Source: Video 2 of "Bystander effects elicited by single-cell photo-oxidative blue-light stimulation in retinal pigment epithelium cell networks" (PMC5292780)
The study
The authors grow ARPE-19 cells (an immortalised human retinal pigment epithelium line) as connected monolayers, stimulate a single cell with a blue laser spot to cause photo-oxidative stress, and image calcium, reactive oxygen species, mitochondrial membrane potential and cell death in that cell and its neighbours.

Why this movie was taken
It most likely shows the calcium experiment with the gap junction blocker 18-β-glycyrrhetinic acid (βGA), applied 60 min before imaging; the concentration is not given for this movie. Green would be Fluo8, brighter when calcium rises. The paper also cites this number once for CellRox Green, an oxidative stress dye, so the identification is not certain. One cell, described as central, is stimulated over its mitochondrial network (488 nm, 1 Hz, 10% laser intensity). Single panel, spinning disk confocal, ×60 lens. No clock or scale bar is seen in the first and last frames; frame interval and total duration are not stated.

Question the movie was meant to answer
With the gap junction blocker present, does the green signal change in the stimulated cell or in other cells, and if so, when and where?

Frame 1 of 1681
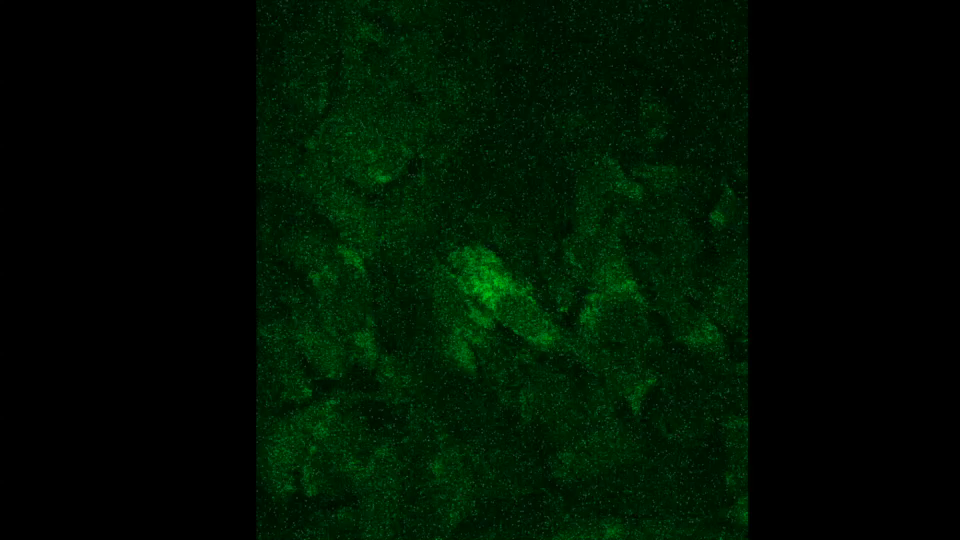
These ARPE-19 cells form a connected retinal pigment epithelial sheet, in which gap junctions normally let ions and small messengers such as IP3 pass directly between cytoplasms. In other epithelia, a stressed cell can spread a calcium rise this way, or by releasing ATP that acts on its neighbours' purinergic receptors. Blue light aimed at one cell's mitochondria should excite flavins and porphyrins there, generating reactive oxygen species that may release calcium from stores or open plasma membrane channels. With βGA blocking gap junctions, the experiment asks whether the response stays in the stimulated cell; βGA can also inhibit hemichannels, so it may not isolate one route.

The sheet appears to be near rest: most cells give a weak, uneven signal, consistent with low cytosolic calcium if the dye is Fluo8. One elongated central cell is already brighter, mostly beside a dimmer oval that is probably its nucleus. It may be the target, though nothing marks it. Its signal could mean higher calcium, more dye or a thicker cell body, and one frame cannot separate these. The dim nucleus argues weakly against strongly oxidised CellRox Green, which binds DNA. This uneven baseline means each cell must be compared with itself.

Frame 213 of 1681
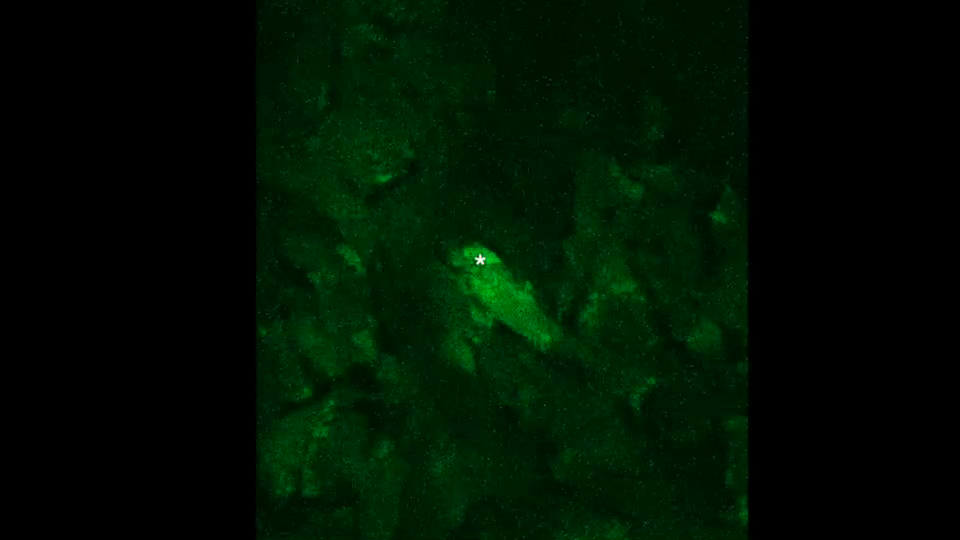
The marked central cell has now responded, probably with a calcium rise that shows first and most in its nucleus. The asterisk, presumably the laser target, sits in the cytoplasm at the end away from the nucleus. Every part of the cell held steady through about frame 178; by frame 213 the nucleus had gained about 60% and nearly matched the cytoplasm, and the rim of the targeted end had gained about a third. The patchy cytoplasm between them did not share this rise and at first dipped by about 5–10%. If the dye is Fluo8, mitochondrial oxidants may have triggered store release or calcium entry, with calcium reaching the nucleus through its pores; the organelle-rich cytoplasm may hide the change because it was already bright, or it may be giving up calcium. The asterisk fades out and back around frame 174, just before the rise, which may mark time zero, but laser onset is not shown.

The nuclear gain also fits oxidised CellRox Green binding DNA, so the initially dim nucleus no longer helps identify the dye; a later fall would favour calcium. Neighbouring cells, even those touching the target, stay within about 5% of their own baseline, consistent with βGA confining the signal, though a delayed response remains possible.

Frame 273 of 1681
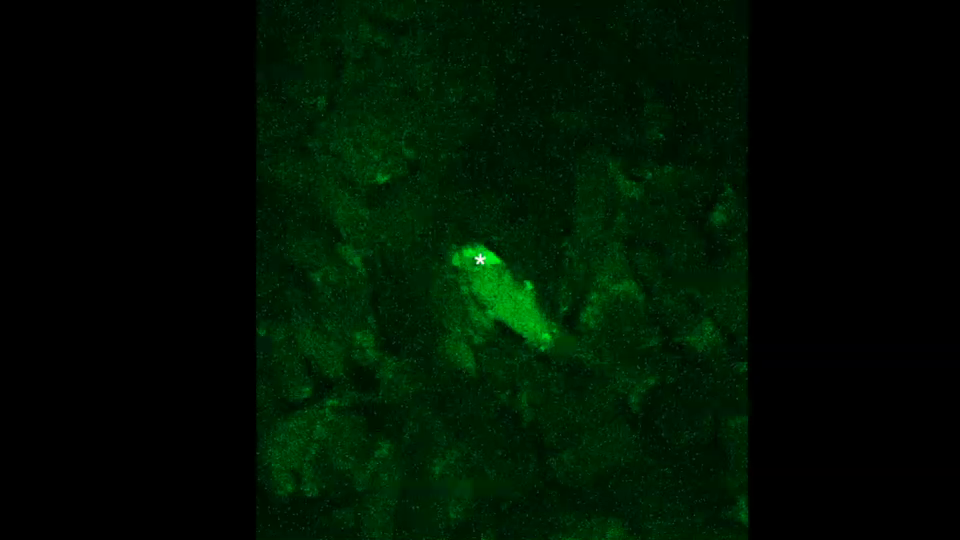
The targeted cell is still climbing rather than recovering: its nucleus rises until about frame 253, then levels off at about 2.4 times its starting signal, with nucleus and cytoplasm now almost uniform and the cap under the asterisk brightest and still creeping up. If this is Fluo8, calcium is entering or leaking from stores faster than the cell clears it. Oxidants are known to impair the SERCA and plasma membrane calcium pumps, and damaged mitochondria would supply them with less ATP, so failed clearance is plausible. The plateau could also be dye saturation. A slow rise without decay would equally suit accumulating oxidised CellRox, so the dye stays unresolved.

The cell keeps its outline while it fills, with no convincing bleb at either end, so no cortical damage is visible yet.

Neighbours, including those in contact, still show no rise, consistent with βGA confinement, although this movie holds no untreated comparison.

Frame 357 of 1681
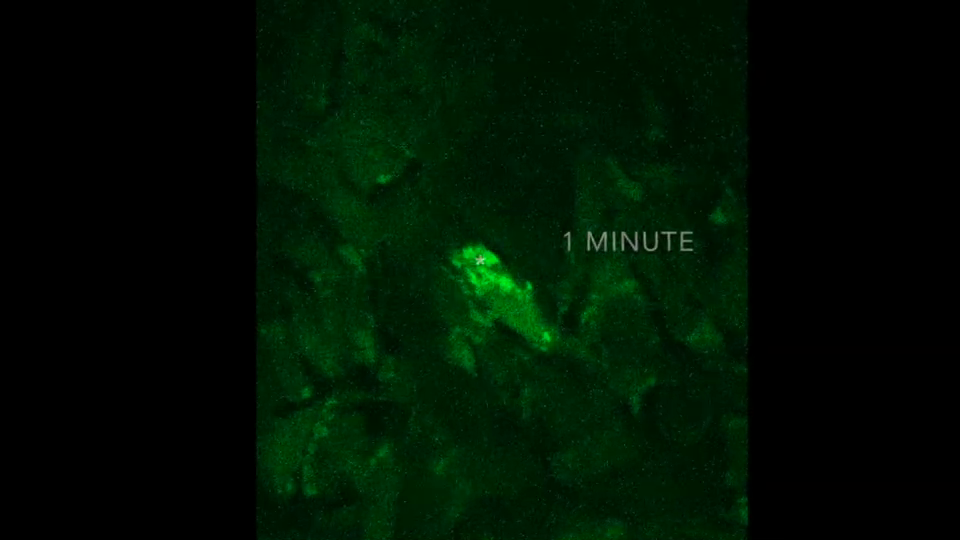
The targeted cell has passed its peak and is losing nuclear signal quickly while its patchy cytoplasm gains. The nucleus and far end of the body dim slowly from about frame 280 and faster after about frame 310, so that by frame 357 the nucleus has lost roughly half of what it gained. The cap peaks near frame 316 and then turns down, while the band of cytoplasm between nucleus and target brightens to about a third above its starting level around frame 345. If this is Fluo8, free calcium is falling as pumps or mitochondria take it up, or soluble dye is already leaving; the bright band could be calcium or dye moving into organelles near the irradiated mitochondria. Nuclear dimming favours calcium over CellRox, whose oxidised form normally persists on DNA, but bleaching could contribute.

The "1 minute" label appears as the asterisk fades. This may mark elapsed time or the end of stimulation, so the fall cannot be tied to the laser stopping.

Neighbours still show no clear rise, consistent with βGA confinement.

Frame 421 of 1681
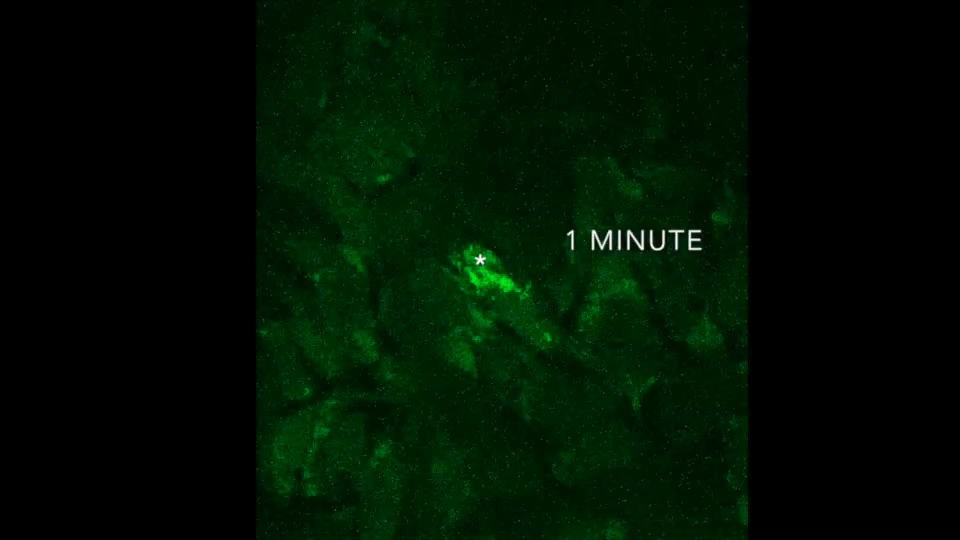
The targeted cell keeps losing its diffusible signal, and a nearby cell has now begun to respond. The target's nucleus falls in one smooth, slowing decline, with no sudden collapse, and is back near its own starting level by frame 421; the cap at the target also fades, while the patchy cytoplasmic band between them stays bright. If this is Fluo8, pumps and perhaps mitochondria are removing cytosolic and nuclear calcium, and the band may be dye or calcium held in organelles. Such a nuclear fall is hard to explain with DNA-bound CellRox, so calcium is favoured. Bleaching of the target, or dye leaking through a damaged membrane, could still mimic recovery.

A broad, previously dim cell on the target's flank, just beyond the bright patches that border it, starts to brighten at about frame 409 and is up roughly 15% by frame 421, filling diffusely across its body. The target is dimming then, so scattered light from it cannot explain the rise. This looks like a small, delayed calcium response, about 1.3 label intervals after the target's, so confinement under βGA is no longer complete. ATP from the stressed target or residual junctional coupling could carry it, or the cell could have fired on its own. The other neighbours hold their levels.

The asterisk returns to full brightness by frame 385, so its fading was probably a title transition, not a sign that stimulation ended.

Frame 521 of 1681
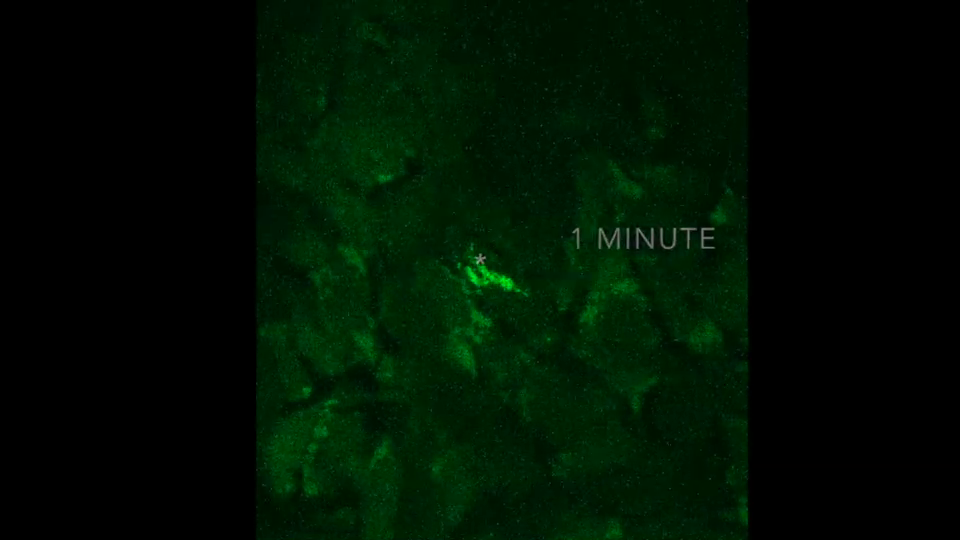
The nearby flank cell now gives a clear transient while the targeted cell empties. Its signal climbs to about 30% above baseline across the body and up to 45% near its edge, with peaks around frames 450 and 495, so it looks like a calcium response with repeated release. It fills a dim area that is probably its nucleus, whereas the bright patches between it and the target do not rise. The response is several-fold weaker than the neighbour responses in the paper's companion Video 1, presumably the same dye without βGA, where cells around the target rise more than threefold. βGA may therefore have weakened or limited transfer, leaving one cell to respond through ATP or remaining junctions; a spontaneous event is also possible.

The targeted cell has dropped below its own starting level in the nucleus and far end since about frame 440, the cap is following, and only a narrow, sharp-edged cytoplasmic band beside the target stays bright. Pumping calcium out should return a living cell to its own resting level, so oxidant damage may have made the plasma membrane leaky, letting soluble dye escape while dye inside organelles, perhaps mitochondria or ER, stays behind. My preference for pump-driven recovery was too confident; a membrane-integrity dye would be needed to decide. Simple bleaching fits less well, because the band nearest the target persists.

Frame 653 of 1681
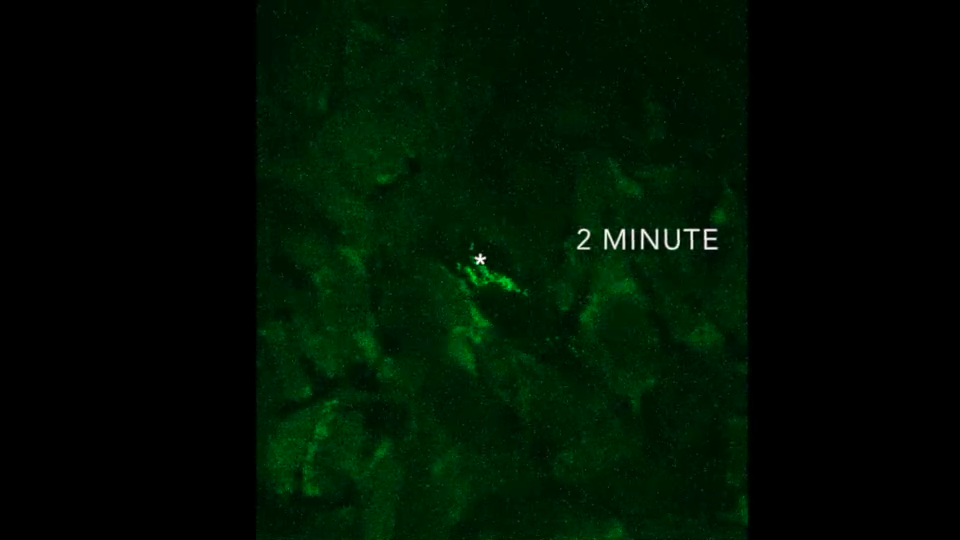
The flank cell's response runs its course while the targeted cell empties further. The flank cell peaks once more near frame 560, then falls back to within about 5–10% of baseline by frame 653, so it clears its own calcium and returns to rest, as a living cell should. Its three peaks come roughly 45–65 frames apart, about 15–22 s if the labels are true minutes, a rhythm that would suit repeated store release. No second ring of cells lights up around it, so the signal does not travel as a wave under βGA.

The targeted cell does the opposite: the body beyond the band, including the former nuclear area, is now darker than much of the surrounding sheet, although this cell began brighter than its neighbours. That strengthens the case that it has lost dye through a damaged membrane, since pumps alone should bring it back to its own resting glow. A living cell could still look this dark if its dye were bleached.

The surviving band beside the target keeps its shape but slowly dims and breaks into granules, as expected if dye held in organelles is bleaching or escaping, or if stored calcium is leaking out. The label now reads "2 minute"; if it counts elapsed time, most of the nuclear loss took roughly a minute.

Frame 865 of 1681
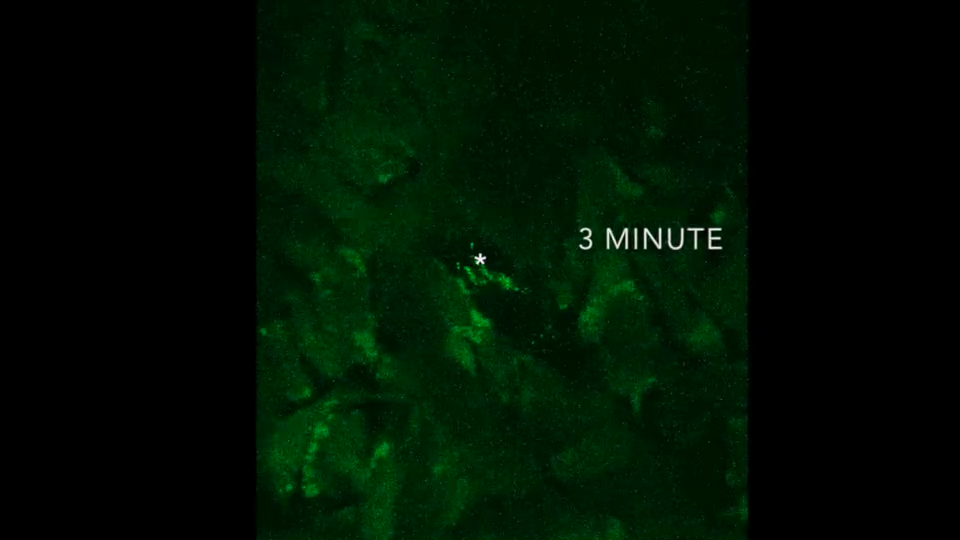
The targeted cell stays emptied: its former nucleus and far end remain darker than the surrounding sheet for another labelled minute, with no refilling. This lasting loss fits dye escape through a damaged membrane better than pumping calcium back to rest, though bleaching remains possible. The band beside the target thins and fragments slowly, so the organelles that probably held this signal are still losing dye or calcium. Faint specks in the dark far end change position between frames and may be dye-filled vesicles or organelle fragments drifting, although some could be noise.

Some other cells now brighten slowly. The patches bordering the target gain about 15%, and a group of cells several cell widths away gains about 15–35%, while cells on the opposite side of the sheet dim by about 12% and the dim nucleus of another neighbour does not fill. A sheet-wide contrast change cannot do this. A slow calcium drift or oxidative stress in these cells is possible, but the distant group also looks sharper, so a slight tilt of focus could produce much of it. The flank cell that responded earlier is back at baseline and stays there.

If the 1- and 3-minute labels count from stimulation, time zero falls near frame 174, making the target's rise prompt.

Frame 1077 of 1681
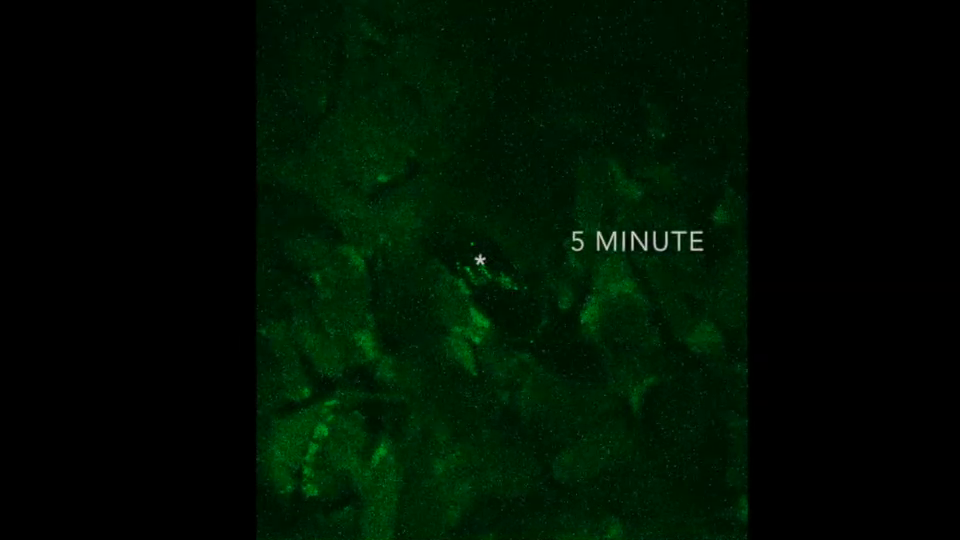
The targeted cell still has not regained its signal, and its remaining organelles keep losing theirs. The band beside the target thins further into faint granules, and most of the scattered specks in the dark far end are gone by about frame 936. With no refilling through the "5 minute" label, lasting dye loss through a damaged membrane remains likelier than calcium recovery, though death itself is not shown. A faint streak appears within the dark region by about frame 901 and holds its place. It may be retracting membrane or the exposed edge of a neighbour.

The sheet is not silent. An elongated cell several cell widths from the target peaks about 55% above its starting level near frame 1018, with smaller peaks near frames 895 and 955 that look like calcium oscillations on top of its slow rise. Small rises of about 10–20% appear in other scattered cells at different times, and the neighbour with the dim nucleus gains about 15% around its nucleus between frames 980 and 1030 without the nucleus filling. These events are weak, asynchronous and not ordered by distance from the target, so they look more like individual cell activity than a wave travelling outward. A focus tilt may add to the slow part of the rise.

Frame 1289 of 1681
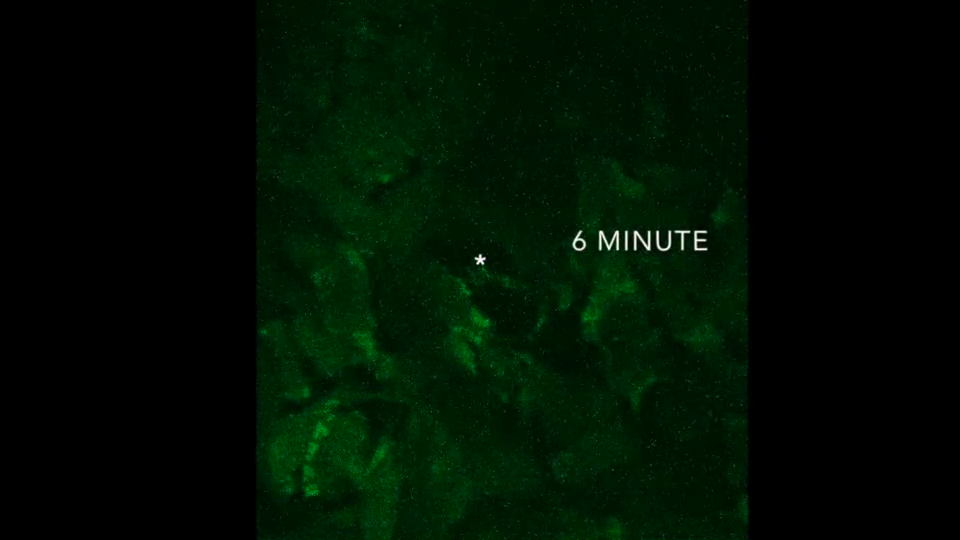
A neighbour of the emptied target now gives a discrete, short response. The cell with the dim nucleus brightens around its nucleus from about frame 1205, peaks about 30% above its starting level near frame 1243, and is back down by about frame 1275, roughly 20–25 s if the labels are true minutes. Both sides of its perinuclear cytoplasm rise together while the sheet around it does not, so this is probably a small calcium release rather than flicker or a contrast change. Its nucleus hardly changes, so the rise is far weaker than the target's. Another cell further away brightens briefly by about 20–30% near frames 1110 and 1200. Coming some six labelled minutes after the target's rise, these events could be late responses to the damage or ordinary spontaneous activity; the movie cannot tell them apart. They do not join into a wave, as expected if βGA limits transfer.

The targeted cell is still losing its last organelle signal, with no sign of recovery. The granules beside the target fade smoothly but remain visible above the dark cell body at frame 1289. If they were dye-loaded mitochondria or ER, they are probably still leaking or bleaching. The former nucleus stays dark, so lasting dye loss through a damaged membrane remains the better explanation.

The thin streak in the dark area grows clearer without moving. It may be a neighbour's process or membrane exposed as the damaged cell retracts, but no closure is visible.

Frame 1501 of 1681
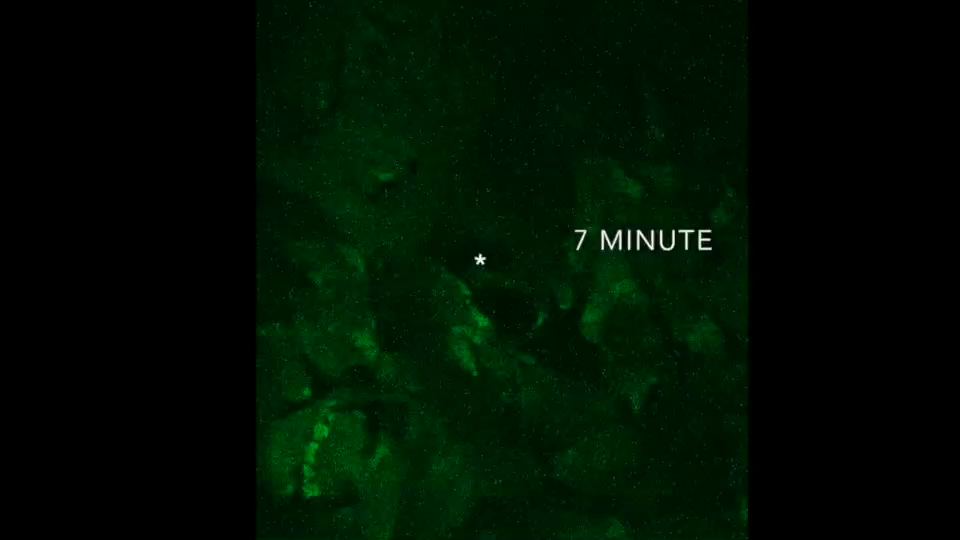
The targeted cell has now lost nearly all its dye signal. The last granules beside the target dwindle to faint traces, and the former nucleus stays dark through the "7 minute" label. This cell can therefore no longer report its own calcium: darkness fits a leaky membrane, but bleached dye would look the same, so it is not proof of death.

The cells bordering it keep their patchy cytoplasmic signal, so the loss of dye has not spread to them. The neighbour with the dim nucleus, at rest again after its brief response, dims slightly below its starting level by frame 1501, and its nucleus never fills as the target's did. Cells across much of the sheet dim by about 10–20% from their starting level, which suggests bleaching, so weak responses are harder to see now; the distant group that brightened earlier stays above its starting level but no longer climbs. No new strong response appears in this interval.

The thin streak in the dark gap persists without advancing, and the dark area does not shrink, so the neighbours show no closure.

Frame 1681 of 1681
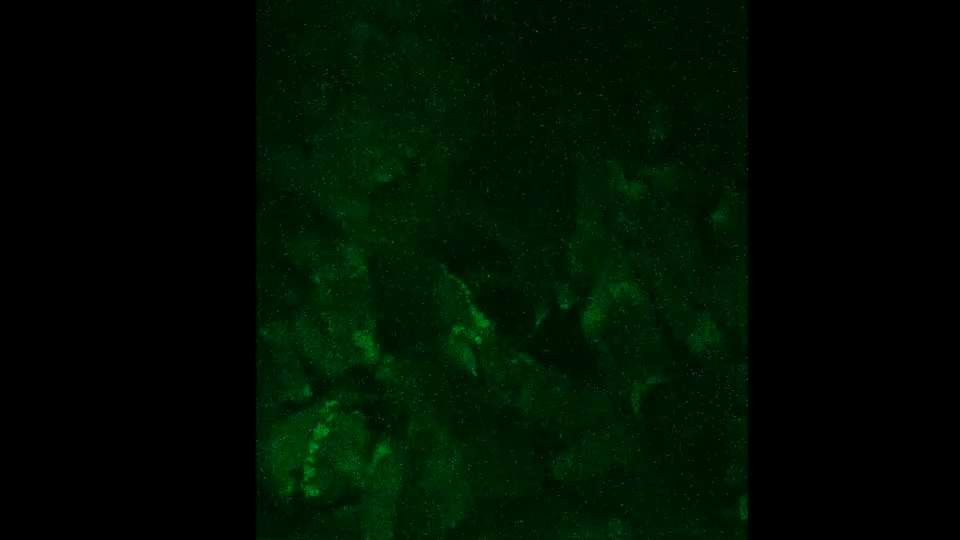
The sheet has settled into a lasting state: the targeted cell stays dark, and its neighbours still hold their own patchy cytoplasmic signal. Nothing refills the former nucleus or the targeted region before the movie ends, so a living cell that had simply pumped its calcium down remains the weaker explanation. Dye loss through a damaged membrane is still likelier, though bleaching and actual death cannot be separated here.

The neighbour with the dim nucleus dims steadily around its perinuclear cytoplasm, to about a fifth below its starting level, without its nucleus filling; cells on the far side of the sheet have dimmed as much, so bleaching is the likely cause. The cell bordering the target shows a sharper, beaded edge in the last frame, but this is probably a focus or compression change. The dark gap does not close.

Overall, the target rose early, most strongly in its nucleus, then lost its signal. A flank cell answered weakly about 1.3 label intervals later and recovered, and a few other cells gave small, scattered, mostly brief rises, but no strong wave crossed the sheet. If the dye is Fluo8, this fits βGA strongly reducing spread without abolishing every neighbour response.

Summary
ARPE-19 cells can share ions and small messengers through gap junctions, which βGA should block. Blue light on mitochondria should generate oxidants that release stored calcium or admit it from outside. In this sheet, the central cell began brighter than its neighbours, with a dim nucleus. It held steady to about frame 178, then its nucleus rose to about 2.4 times its starting signal by frame 253, the cap at the target nearly doubled, and the patchy cytoplasm changed little at first. The nucleus then declined smoothly from about frame 280, passing its starting level near frame 430 and staying at background after about frame 700. A granular band near the target faded more slowly, halving about every 330 frames (almost two label intervals), and was only a trace by frame 1501. This probably reflects a calcium rise, then dye loss through a damaged membrane, although bleaching could look the same. Label times are approximate, and laser onset is not shown. A cell on the target's flank gave a weak transient from about frame 409 to 660, and a few others showed small, scattered rises later.

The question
The signal changes most in the stimulated cell: it rises between about frames 180 and 253, then falls, with most of the loss between frames 310 and 650. It also changes weakly elsewhere. The flank cell rises from about frame 409, some 1.3 label intervals after the target, by about 30% across its body (up to 45% at its edge), with three peaks, and recovers by about frame 660. The neighbour with the dim nucleus rises about 30% around its nucleus near frame 1243 for some 70 frames. A distant group brightens slowly by up to about 55% near frame 1018, partly perhaps from focus tilt. None forms an outward wave. In the companion Video 1, presumably the same dye without βGA, the target fills and empties in the same way, but most cells around it rise more than threefold about one labelled minute after it. The comparison supports strongly reduced spread here, with one movie of each and the treatment of Video 1 unconfirmed. Gap junction block is not the only possible cause: in arterial endothelium, 18βGA also suppressed IP3-evoked calcium release and depolarised mitochondria (PMC9328419). The dye is unconfirmed, although loss of nuclear signal favours Fluo8.

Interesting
1. The target's nucleus empties below the sheet's level and never refills, and the target in Video 1 does the same. This suggests membrane rupture more than calcium clearance (moderately sure), and that βGA does not protect the stimulated cell. Propidium iodide entry, together with a calcium-insensitive cytosolic dye, would separate rupture, bleaching and recovery.

2. A granular band beside the target outlasts the diffusible signal by several labelled minutes. It is probably dye held in mitochondria: in companion Video 3, whose second label outlines mitochondria, the signal that survives nuclear emptying lies on them, although the dye there is not confirmed to be the same. A mitochondrial marker and an organelle-targeted calcium sensor would show whether calcium or dye is lost here.

3. One flank cell responds about 1.3 label intervals after the target, while the target is losing its signal, and pulses three times. ATP leaking from the target could drive this (a guess; spontaneous activity or residual coupling would look the same). In mechanically stimulated ARPE-19 sheets, a calcium wave modelled with ATP and stretch still crosses cells whose gap junctions are blocked by the related α-glycyrrhetinic acid (PMC4466493), so the weakness of the response here is itself notable. Adding suramin or apyrase, and repeating the experiment with another junction blocker, would test which route carries it.

